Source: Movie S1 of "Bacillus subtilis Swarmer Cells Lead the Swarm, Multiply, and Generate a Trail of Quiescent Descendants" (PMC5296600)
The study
On soft synthetic agar (B medium, 0.7% agar, 30°C), B. subtilis spreads from a central inoculum as branches called dendrites, which stay one cell thick for up to about 1.5 cm. The authors compare cells at different positions along the dendrites, using reporters of DNA replication, ribosome production and cell wall synthesis, to ask which cells are growing.

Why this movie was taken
It is part of the basic physical description of the swarm. It shows the cell population the authors call swarmers, at the edge of an advancing dendrite, filmed in situ on the plate. The strain is SSB2026, a derivative of laboratory strain 168 with functional sfp and swrA genes. It carries no fluorescent reporter; the greyscale image appears to be phase contrast, although the caption does not say so. Single panel, 63× air objective, 40 images/s. No clock or scale bar is visible; about half of the file's frames are duplicates.

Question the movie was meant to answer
How do individual cells and groups of cells behave at the edge of a dendrite, and does this depend on their position relative to the border?

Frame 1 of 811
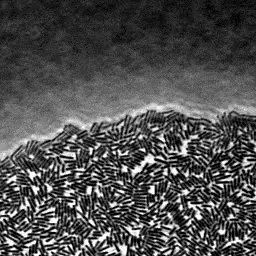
Bacillus subtilis swarmers colonise soft agar as a sheet of rod-shaped cells within a thin film of liquid. In other work, each swarmer carries many flagella, whose rotary motors push it along; SwrA raises flagellar gene expression, and Sfp activates the synthetase that makes surfactin, a lipopeptide that lowers surface tension so the film can spread over the agar. This strain has both genes functional, which 168 normally lacks. The movie asks whether cells held at the liquid's edge behave differently from those just behind it.

At this moment the population forms a crowded single layer, with nearly every rod separately resolved and little sign of stacking. Neighbouring rods lie side by side in small rafts of several cells, but raft directions change over a few cell lengths, so order is local only; rods this dense probably align through collisions and shared flow. Cell-free pockets between the rafts leave room to move. Along the border the rods pack more tightly, some pointing outward and others, including a few long cells or unseparated chains, lying along it. Capillary force at the film's rim probably confines them, as no cells are visible on the agar beyond. A single frame cannot show who is swimming.

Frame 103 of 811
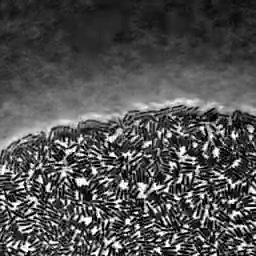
Swarmers behind the border are moving so fast that the sheet completely rearranges. Counting duplicates, this interval is roughly 1.3 s at the stated camera rate, yet no interior raft or cell-free pocket from the start can still be recognised; rafts break up and re-form within a fraction of a second. Flagellar propulsion is the likely driver, with collisions and shared flow aligning neighbours briefly. The layer still looks one cell thick, since the smeared dark patches are probably video compression, not stacking.

The border behaves differently. It keeps its broad outline while its small bulges change and its cells stay packed, many now lying along the rim. It has also crept outward, by most of a cell length on the lowest flank and as much where a recess in the upper rim has filled, but by little at the central bulge and hardly at all at the far upper end. Growth is far too slow to account for this in seconds; swimmers pressing on the rim and liquid spreading, eased by surfactin, are likelier causes. No cell is seen leaving the layer.

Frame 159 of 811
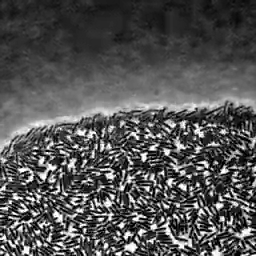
Border swarmers form a more continuous band and some hold their places, while the cells behind them keep mixing. Over about 0.7 s, counting duplicates, gaps that split the lower rim into separate blocks fill, leaving a band of rods that mostly lean the same way or lie along the edge. The lean was already there on the lowest flank, so what changes is mainly that the blocks join. Along the centre, a few rods lying flat at the very edge stay in the same spot for about half a second, whereas interior rafts and cell-free pockets are unrecognisable after a tenth of a second or less. So mobility depends on position: the outermost rods probably stick at the rim, held by capillary force or packing, while swimmers behind have room to turn.

The border moves unevenly. Notches fill on the lower flank, the central bulge flattens slightly, and the far flank pushes out by about two thirds of a cell length at most. This looks like local swimmer pressure and flow redistributing liquid, with surface tension smoothing the rim, rather than uniform expansion. Rods remain inside the layer.

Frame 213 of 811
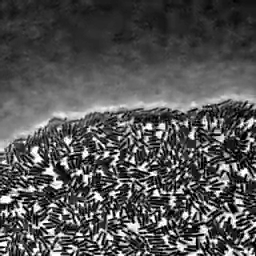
Border swarmers push out a new bulge on the lower flank, while the upper end of the rim fills out and the lowest stretch gives a little ground. Over roughly 0.7 s, counting duplicates, a packed cluster on the lower flank advances by a bit over half a cell length, mostly late in the interval, and the border bends around it without releasing any cells. The upper end gains just under half a cell length as the ground on either side of its earlier peak fills, and the lowest stretch draws back by about a quarter. Between them a notch on the upper rim opens, shrinks and is shallowly present again, so the front yields and recovers locally. Swimmers pressing from behind probably deform it against surface tension, though local liquid flow could do the same.

Orientation at the rim also changes: rods near the new bulge now stand steeper, while those along the centre lie flatter against the edge. Border cells therefore do reorient, over tenths of a second, but the dense band itself persists. Behind it, rafts and cell-free pockets keep turning over faster, with no lasting direction, so mixing still depends on distance from the rim.

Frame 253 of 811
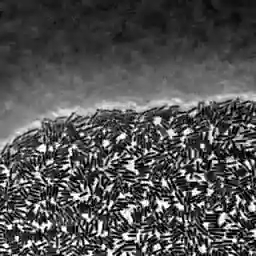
Border swarmers are filling the ground beside the earlier bulge, so the lower flank advances as a broader front. Over about 0.5 s, counting duplicates, rods beside the bulge move out by up to about half a cell length while its tip barely advances. On the upper rim the notch deepens and then closes after roughly a third of a second, leaving a shallow recess beside it; two other recesses open briefly along the centre and fill. Swimmers and liquid probably enter these recesses, where surface tension also draws the edge smooth; the frames cannot separate the two.

Some outermost rods do not take part: on either side of the upper notch, one rod lying flat and one lying aslant keep their places for the whole half-second, while the cells under them are replaced. They are probably stuck at the rim. Elsewhere the dense band loosens into separately visible rods, and a cell-free pocket now lies close behind the edge. On the lowest flank rods lie along the curved edge, with steeper ones beside them, so the rim favours alignment without fixing it. Further back, rafts still re-form between successive views and keep no common heading. No cell escapes the layer.

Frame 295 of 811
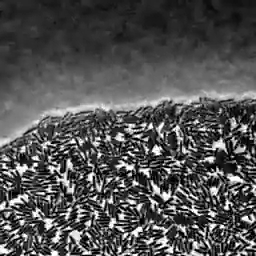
Border swarmers re-form a compact layer after its brief loosening, which suggests that the rim keeps collecting cells even as they change places. Over about 0.5 s, counting duplicates, the pocket behind the edge disappears, and most rods on the lower flank and centre come to lie along the rim in a band one to two cells deep. A few steeper clusters remain. A rod swimming into the film's edge is probably turned parallel to it and held there by capillary force, though packing from behind would also flatten it.

The film advances by roughly half a cell length on the lower flank and at one site along the upper rim, while the centre gains almost nothing. A small cluster at the centre rounds up and pushes at the edge, then flattens within about a quarter-second, consistent with surface tension resisting local pushes. The lower flank is now straighter, meeting the front at a blunt corner.

Farther back, rafts and pockets still turn over within about a tenth of a second.

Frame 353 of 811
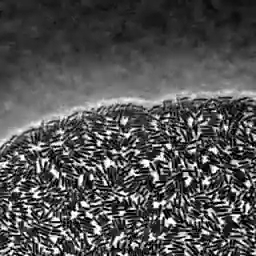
Border swarmers and their liquid film exchange ground along the rim: one stretch advances while a neighbouring one withdraws. Over about 0.7 s, counting duplicates, the blunt corner on the lower flank retreats by roughly half a cell length, mostly in the second half of the interval. The centre bulges outward by a similar amount, first as a narrow peak, then as a broader dome extending along the rim toward the upper side, with a notch beside it. Liquid probably flows sideways as swimmers push in one place and surface tension rounds the sharper corner. The earlier half-cell advances therefore need not be lasting colonisation, since the front can give ground back.

The flattened band on the lower flank also reopens into rods slanted against the edge, while those on the upper rim still lie mostly along it. Alignment with the rim is thus local and reversible. Behind it, rafts and pockets keep re-forming without a shared heading, and no cell leaves the film.

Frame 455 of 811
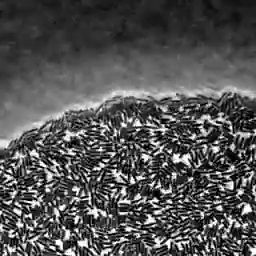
Border swarmers repeatedly push out small clusters, and the film between them then fills in, so this stretch of front makes a net advance. Over about 1.3 s, counting duplicates, a tight knot of rods on the upper rim pokes outward within the first quarter-second and persists for roughly half a second, with a notch deepening beside it. The notch then fills and the knot merges into a smoother edge. A bulge rises next on the lower flank and subsides, and the centre ends as a broad dome, over half a cell length farther out. A fresh cluster with splayed, outward-pointing rods stands on the upper rim.

Jostling swimmers probably supply the pushes, while surface tension draws liquid into the recesses between them; passive flow carrying rods outward remains possible. Most rods on the upper rim still lie along it, but clusters pointing outward accompany several bulges. Interior rafts keep turning over faster than these bulges, and no cell separates from the film.

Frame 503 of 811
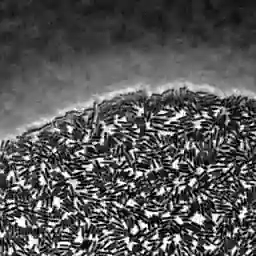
Border swarmers shift the advance along the rim, so the bulging stretch moves from the centre toward the upper side. Over about 0.6 s, counting duplicates, the central dome first widens into a smooth arc. The upper stretch then rises by a bit over half a cell length, and a notch splits the arc into two lobes before growing shallower. Farther along, the front gives back about a third of a cell length where the splayed cluster stood.

That cluster therefore won no lasting ground, and rods on the rising stretch lay mostly along the edge before outward-pointing ones became obvious there. This weakens the link I drew between outward-pointing rods and bulges: some may be carried by sideways liquid flow, or turned after the border moves.

The lower flank barely moves. A rod lying flat at its very edge stays in place for about half a second, while the cells just beneath it are replaced several times, so the outermost cells can be stuck within a cell length of free swimmers. Behind the rim, a fan of rods forms and is gone within about a tenth of a second.

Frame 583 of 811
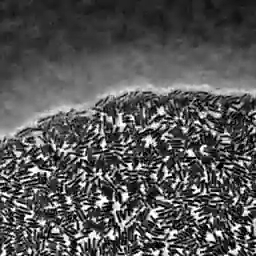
Border swarmers now advance mainly on the lower flank, which had been nearly still, while the upper lobe keeps most of its recent gain. Over about 1 s, counting duplicates, the notch between the two earlier lobes fills first and the front becomes a smooth arc. In the second half of the interval the lower flank swells outward by somewhat under half a cell length, and a dent remains where it meets the central stretch. The upper lobe settles by only about a fifth of a cell length at its crest.

Surface tension probably evens out the arc before swimmers or sideways liquid flow deform it again. On the swelling flank, several outermost rods still lie nearly along the edge, so a bulge does not need rods pointing outward, as I suspected. A small steep cluster on the upper lobe keeps its place for more than half a second without advancing, and then gives way to slanted or flatter rods.

Cell-free pockets again open close behind the central rim, and interior rafts keep turning over without a lasting heading. No cell leaves the layer.

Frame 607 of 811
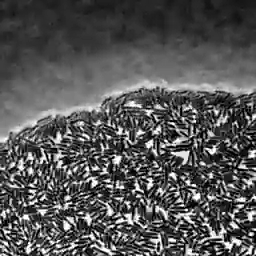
Border swarmers raise another narrow bulge at the centre, this time where rods had stood nearly perpendicular to the rim, and fill a shallow recess farther up. Over about 0.3 s, counting duplicates, upright rods form a short palisade just inside the central edge. In the second half a small peak rises there by roughly a third of a cell length, ending with a fan of rods at its tip. Here steep rods precede the push, unlike on the swelling flank before, so swimmers driving outward may contribute to some bulges, though flow carrying the whole cluster remains possible. Steep rods also appear in the upper recess before it gains about as much.

The lower flank keeps its gain. The dent between it and the centre nearly smooths out, then returns as the centre rises. Between the centre and the upper recess, a row of slanted rods at the very edge holds its pattern for most of the interval.

A cell-free pocket now lies just behind the central rim, with rods lined up along it. Farther back, one pocket and its bordering raft stay recognisable for about 0.05 s, while most of the interior has rearranged.

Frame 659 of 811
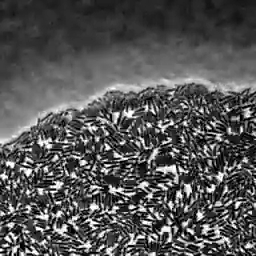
Border swarmers build a new bulge on the shoulder of the centre, beside the dent that separates it from the lower flank, so the dent narrows but is not erased. Over about 0.65 s, counting duplicates, the dent first partly fills and the central peak merges into a smoother arc. Near and past the midpoint, a narrow peak rises on the dent's central side next to a sharp new notch, broadens into a dome, and then the notch fills. That shoulder ends roughly half a cell length farther out, as does a rounded cluster on the upper rim, while the floor of the dent gains much less and the lowest flank draws back by about a quarter.

Surface tension alone would smooth the arc, so raising a peak on it needs a push, probably from swimmers or the flow they drive. Cell-free pockets open just behind the narrow peak, which argues against simple crowding from a packed layer there; rods moving outward may leave them.

Farther back, rafts and pockets turn over with no common heading, and no cell leaves the layer.

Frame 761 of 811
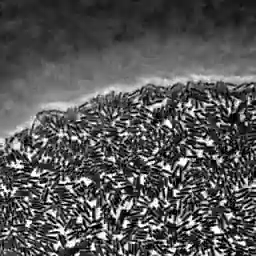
Border swarmers absorb one protrusion and raise another along the rim, while the far upper stretch makes one of the movie's largest gains. Over about 1.3 s, counting duplicates, a rounded cluster on the upper rim sharpens into a narrow peak within the first half-second and remains visible for roughly another half-second. It then disappears into a broad, smooth arc, while the front beside it, farther toward the upper side, gains nearly a whole cell length. As before, the ground beside a peak fills in more than the peak itself advances; surface tension probably draws liquid there.

Late in the interval, the lower flank throws out a blunt corner that rounds into a dome, about half a cell length out. Its outermost rods lie along the curved edge, with a fan of differently oriented rods inside. Swimmers pushing from behind could thus deform the rim while the outer rods stay flattened against it, though flow could do the same.

Interior rafts keep dissolving without a common heading, and no cell leaves the layer.

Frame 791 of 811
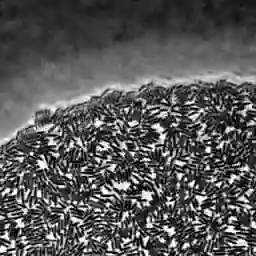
Border swarmers on the lower flank turn from lying along the edge to standing end-on to it, yet gain almost no ground. Over about 0.4 s, counting duplicates, the broad dome there narrows. By mid-interval its curved outer rods have given way to a small, tight block of upright rods, with a cell-free strip just behind it in the current view. Flagellar thrust from a few outward-pointing cells is probably too weak to overcome the film's surface tension, and flow may have turned or replaced the outer rods. Outward orientation alone is therefore not enough to move the front.

At the centre, splayed rods raise a peak that subsides into a rounded cluster, leaving a gain of perhaps a quarter of a cell length.

The upright block stays recognisable for nearly 0.2 s, while interior rafts and pockets are largely remade within about 0.06 s, so cells still exchange neighbours more slowly at the rim. No cell leaves the film.

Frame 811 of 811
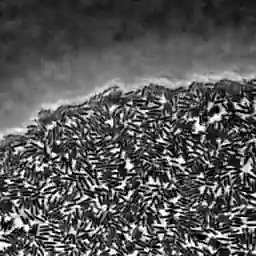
Border swarmers flatten along part of the lower rim again, while a cluster beside the centre jumps outward and then stops. Over about 0.25 s, counting duplicates, the upright block loosens into a rounder knot of tilted rods without advancing. Between it and the centre, steep rods give way to a thin layer lying along the edge. The slanted cluster moves out by about a quarter to a third of a cell length within the first twentieth of a second; its outermost rods then keep their places to the end. The outermost lower flank gains somewhat more, while most of the rim hardly moves. Swimmers and the flow they drive probably deform the rim locally, while surface tension holds cells in.

Interior rafts are remade several times meanwhile, and pockets open behind the upper rim, so the layer still has room to move.

Across the movie, behaviour depends on position: interior swimmers mix freely, whereas border cells pack, reorient more slowly and sometimes stay put singly for up to about half a second. In other B. subtilis swarms too, cells at the very edge are usually stuck or non-motile while those just behind are highly motile (PMC10686836). Rod orientation alone does not predict where the front advances. The movie is far too short to show growth, so it cannot tell which cells are dividing.

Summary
*Bacillus subtilis* swarmers spread as a crowded, apparently one-cell-thick layer in a thin liquid film. Flagella probably drive them, while capillary force at the rim may keep them inside and surfactin probably helps the liquid spread; none of these is labelled, and the liquid's own edge cannot be told from the border of the cells. Over about 10 s (counting duplicates), interior rafts and cell-free pockets kept dissolving and re-forming, mostly within 0.05 s, without a lasting shared heading. Border swarmers formed a changeable packed band in which clusters, and some single rods at the very edge, held their places for 0.2-0.5 s.

The front advanced unevenly in space but steadily on average, by about a quarter of a cell length per second. Bulges rose, merged or subsided, and the lower corner retreated at about 4.4 s. Large local gains came in the first 2 s (lower flank and upper rim), by 5.7 s (centre) and at 8.2-9.5 s (far upper rim). From first to last frame, the rim gained about two and a half cell lengths on average, from just over one on the lowest flank to over three on the upper stretch. Growth in 10 s is negligible, so swimming, driven flow and wetting probably moved it. The texture beyond the border stays in place, which argues against stage drift unless that texture belongs to the optics.

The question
The movie answers this partly. Behaviour depends on position: interior swarmers mix rapidly as short-lived rafts, whereas border swarmers pack against the rim, lie along it somewhat more often than chance, change arrangement more slowly and never visibly leave the layer. After 0.1 s about one in eight patches at the very edge still matches its starting pattern, against almost none in the interior, and the slowing fades within about two cell lengths of the rim. Groups at the border bulge and subside with it. Frames 103-145, 213-253 and 455-497 show single edge rods staying put; 253-295 show the band re-forming; 295-353 show retreat; 791-811 show a jump that then holds. This agrees with other *B. subtilis* swarms, where cells at the very edge are usually stuck or non-motile and those directly behind are highly motile (PMC10686836). Interior paths and speeds remain unresolved because cells move too far between images and compression blurs them. The movie cannot show which cells grow.

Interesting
1. Outward-pointing rods do not reliably precede advance: upright rods gained almost nothing at 9.9 s, while flank rods lying along the edge moved out at 7.3 s. Across the movie, stretches with more outward-pointing rods gain only very slightly more over the next 0.2 s. Driven liquid flow may matter more than direct pushing. Fairly sure the link is weak, unsure of the cause. Test with tracer particles, labelled flagella and a motile strain lacking surfactin, with and without added surfactin.

2. Cell-free pockets open just behind some rising peaks, as at 8.0 s, so tight packing there may not always be required. On average, though, pockets near the rim are slightly rarer, not commoner, behind stretches that have just gained ground, so outward swimmers do not generally leave pockets. Fairly sure they occur, doubtful that they are linked to advance. Test by correlating density with rim displacement in uncompressed, high-speed recordings.

3. Single rods can stay at the very edge for up to about half a second while the cells beneath them are replaced, so the rim holds some cells and not just a pattern. They may be pinned by capillary force where the liquid is thinnest, have idle flagella, or be blocked by neighbours. Sure for the few rods that can be followed, unsure how typical they are. Test by mixing in a few fluorescent swarmers with labelled flagella and timing their stay.

